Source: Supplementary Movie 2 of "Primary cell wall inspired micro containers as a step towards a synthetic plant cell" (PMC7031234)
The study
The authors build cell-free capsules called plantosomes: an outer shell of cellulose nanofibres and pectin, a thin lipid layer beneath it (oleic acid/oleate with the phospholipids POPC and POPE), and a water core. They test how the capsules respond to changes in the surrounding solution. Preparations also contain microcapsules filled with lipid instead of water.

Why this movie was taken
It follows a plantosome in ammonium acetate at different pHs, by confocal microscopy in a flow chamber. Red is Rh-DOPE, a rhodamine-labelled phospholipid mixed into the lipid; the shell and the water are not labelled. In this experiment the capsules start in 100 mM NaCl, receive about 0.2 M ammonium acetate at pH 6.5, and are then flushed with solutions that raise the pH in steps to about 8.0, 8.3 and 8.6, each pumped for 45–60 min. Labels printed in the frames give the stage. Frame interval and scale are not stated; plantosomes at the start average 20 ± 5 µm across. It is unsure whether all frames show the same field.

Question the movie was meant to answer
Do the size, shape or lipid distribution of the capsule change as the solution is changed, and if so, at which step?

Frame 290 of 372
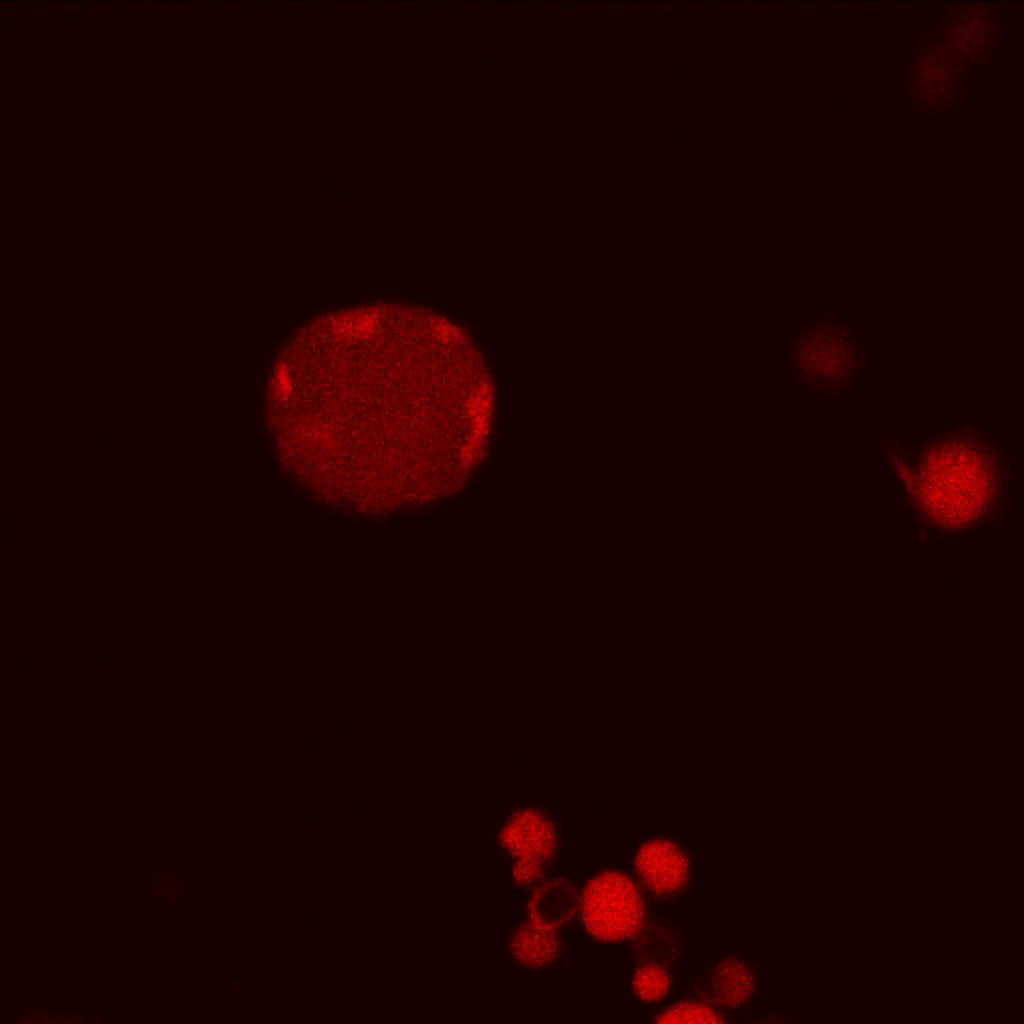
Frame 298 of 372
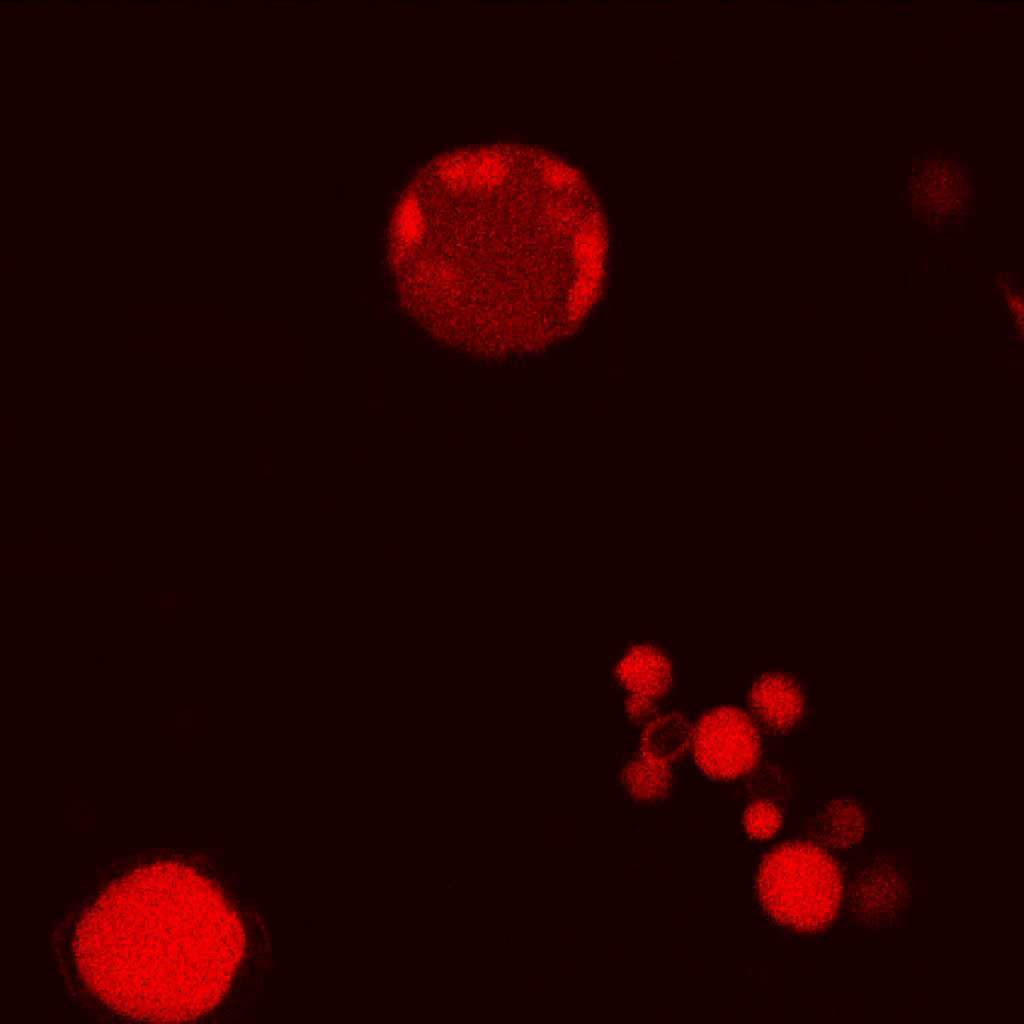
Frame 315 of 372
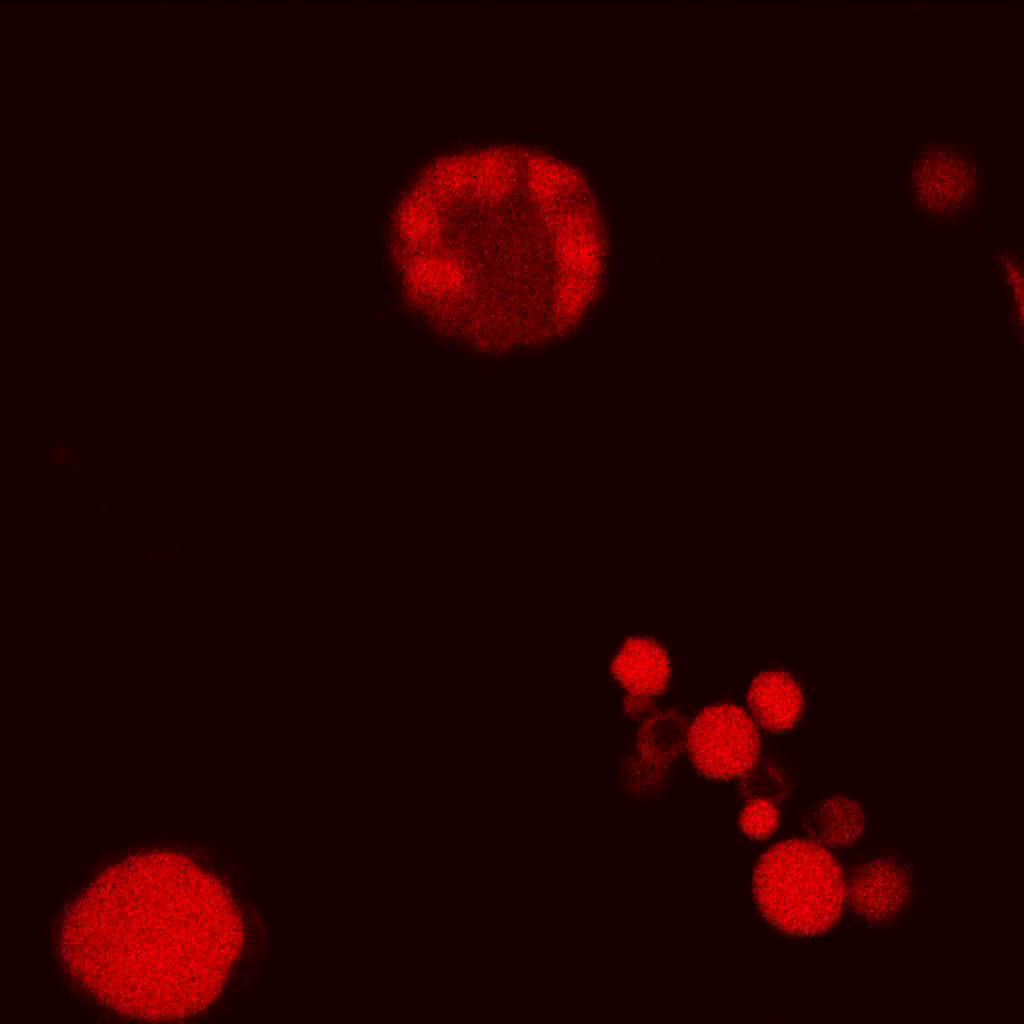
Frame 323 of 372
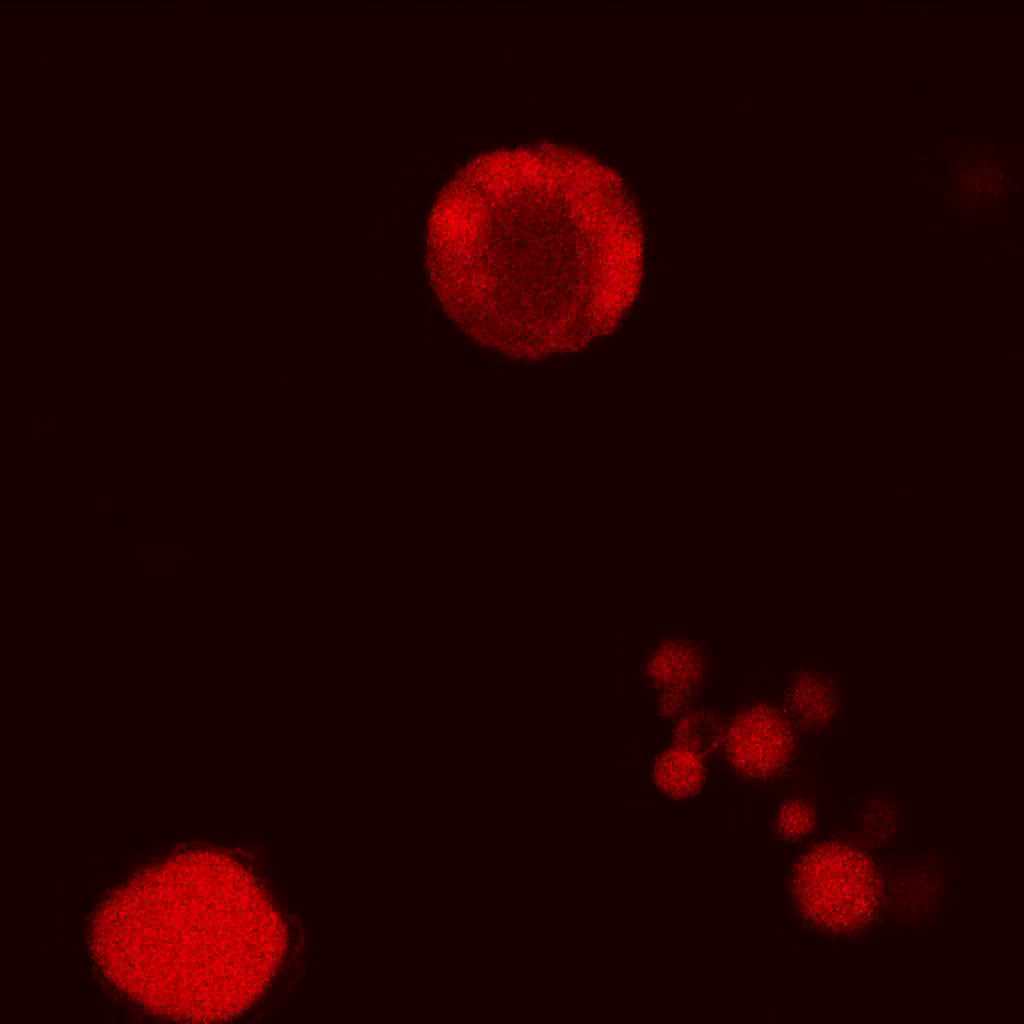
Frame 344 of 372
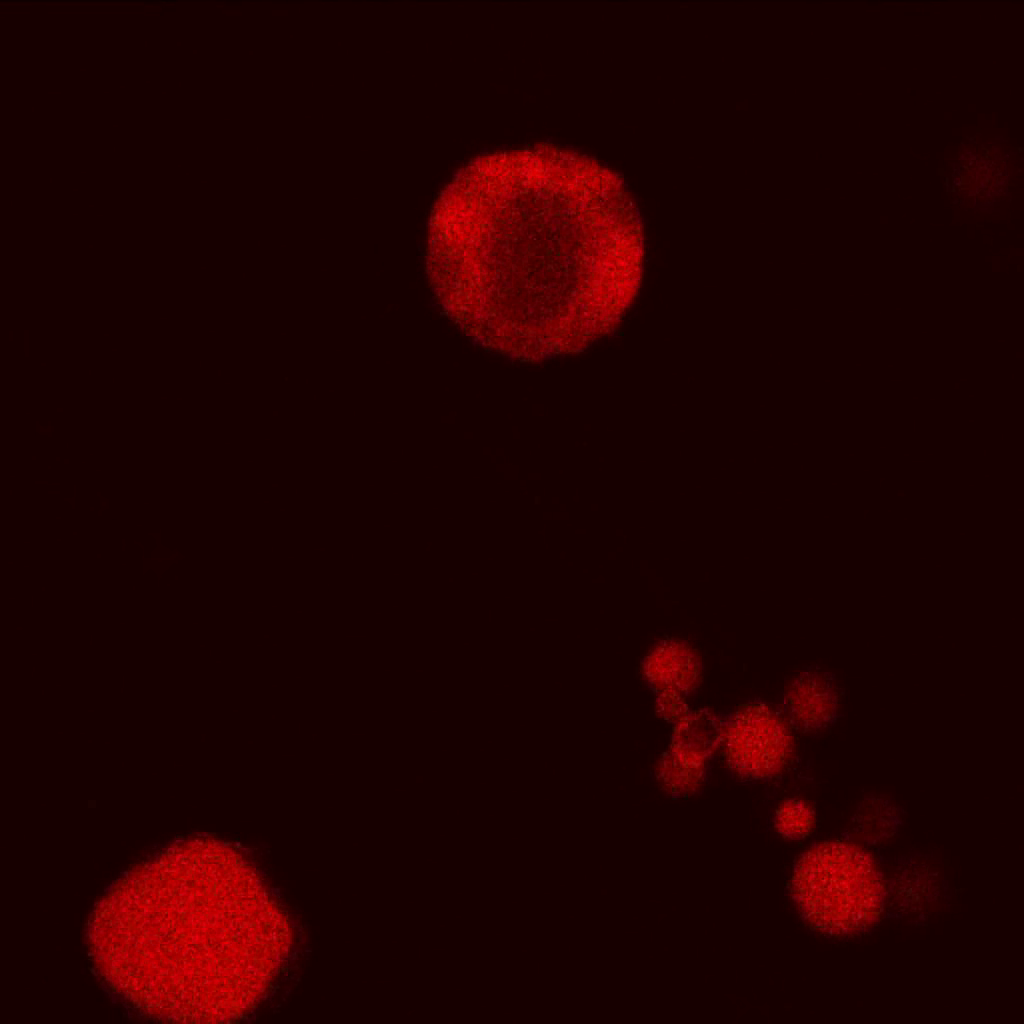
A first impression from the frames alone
A hollow to filled to partly hollow sequence: lipid separates again after the swelling. Seen: a uniformly labelled interior develops bright patches at several places on the periphery. They thicken inward and merge into a broad band around a dimmer core. The capsule thus goes from clear-cored (to about 203), to filled (232-276), to dim-cored. The new core still holds label and the band is broad, so the first state is not restored. Inference: the swollen lipid passes a composition or ionisation limit and splits into lipid-rich and lipid-poor phases, with the rich phase wetting the shell. Phospholipid-rich and oleate-rich fractions may part, since Rh-DOPE reports the phospholipid-like phase and may miss oleate.

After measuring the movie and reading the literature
Lipid regroups at the capsule wall after swelling
In one filmed artificial plant-cell capsule, after it swelled and its labelled lipid spread evenly inside, bright lipid patches appeared at fixed places on the wall and grew into a thick band around a paler, still labelled centre; why is untested.

This rests on one plantosome in one optical plane. Two tests limit it from the start: label within the section is not conserved, and no z-series covers the onset.

When the pH is stepped to 8.6 the capsule rounds up and swells with its label spread evenly. From frame 276 to 284 the core fades to 0.70; volume gain with neighbour fading predicts 0.71. Up to here it behaves as a closed bag of lipid dispersion taking up water.

Then, at 285-286, as swelling ends, bright patches appear at several separate wall sites. They grow inward at almost constant outline, from 3% of the section at 288 to 46% at 312, at fixed angles. The core keeps label, so the original empty core is not restored. The observation is confirmed, with slightly earlier onset. The last closing of the band at 317-319 coincides with a focus step (neighbour sharpness 18.6 to 10.8) and should not be leaned on; most growth came earlier, with neighbours steady. A gain step at 291 follows onset, though it brightened the core more than the neighbours, which is unexplained.

Is it a separation? Partly supported. For it, patch area doubles between 297-300 and 309-312 while the core falls 14.5% and patches only 7.3%. Against it, the section mean rises 3.8% while neighbours fade 0-8%: the dim region supplied only about 15-60% of the added patch label. The rest came from above or below, so wall-held lipid spreading into view is a close rival. Filled neighbours show no patches by eye, and the paper's still after 1 h (Fig. 5f) looks less contrasted.

The chemistry is untested. Phospholipid is 0.22 mol% of the lipid, too little for a bulk phase this large. More lipid per volume, such as clustered oleate membranes, is the simpler reading, but it is inference. Cited clustering weakens toward pH 9, and few Maltese crosses argue against thick ordered stacks.

The paper shows this capsule's end state (Fig. 5e, f, h; S8) and one other plantosome with a crescent (Fig. 5j). The passages read mention a crowded interior and outward lipid movement, not patches. No other movie (0 of 3) repeats the sequence or tests it fairly. Fatty-acid clustering and dense phases are known; what is left as new is the time order in one capsule. A z-series through onset and a fatty-acid label would decide.

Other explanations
(1) Wall-held lipid above and below the plane (left from the old lipid layer) swells or spreads into view, no true separation: about 35%. For: section total rises; thick wall layer before filling; paper says lipid moves outward during expansion. Against: no rim brighter than the core in-plane at 276-284; core drops below dilution; separate fixed sites. Not excluded without a z-series.
(2) Plane sliding through static 3D structure, including settling of this capsule alone: about 12%. For: real focus step at 315-317; section total rises; uneven brightening at 291. Against: neighbours steady through 284-314; outline constant while patch fraction grows five-fold (0.09 at 291 to 0.46 at 312).
(3) Gain, saturation or splicing: about 2%. Onset precedes the gain step; saturated pixels about zero.
(4) Phospholipid-rich against oleate-rich bulk phases, as first proposed: about 3%. Against: the 0.22 mol% budget. Selective dye partition is not excluded.
Remainder (about 3%): other causes.

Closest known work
Nearest, opened: PMC7031234 (source): same capsule; end state displayed, sequence filmed, not described in the passages read. Its SI Note 4 reports oleate/phospholipid vesicles aggregating at pH 8.6 and cites larger clusters near pH 8.0 than at 9.0. Same: clustered oleate membranes. Differs: no wall, no swelling.
Nearest outside paper, opened (passages): PMC6128866, pH-driven switch between fatty-acid vesicles and a dense micelle coacervate at about pH 8.9, with proteinosomes. Same: fatty-acid dense phase as pH rises, with shells present. Differs: myristic acid with guanidinium; coacervate outside the shell.
PMC12077510 (opened, passages): later plantosomes for drug release; sequence not seen there.
PMC12716314 and PMC4197780 (abstract openings only): wetting of multiphase coacervates with fatty acids; swelling-driven domains in the membrane plane.
Left as new: only the time order (even, then wall-seeded patches, then band) as swelling ends inside one capsule.

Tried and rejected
Gain-step and saturation artefact (rejected: onset at 285-286, gain step at 291, saturation about zero). Capsule rotation (rejected: maxima keep their angles). Splice of a different capsule (rejected: smooth area and position through onset; neighbours recognisable after reframing). Strict in-plane label balance (failed: label rises in the section). Large microcapsule as pure bleaching reference (weak: it swells, 23,809 to 26,426 px from 298 to 312, so a 0-8% range is used). Repeat in Movies 1, 3, 4 (no fair test). Evenness of neighbours was judged by eye only.

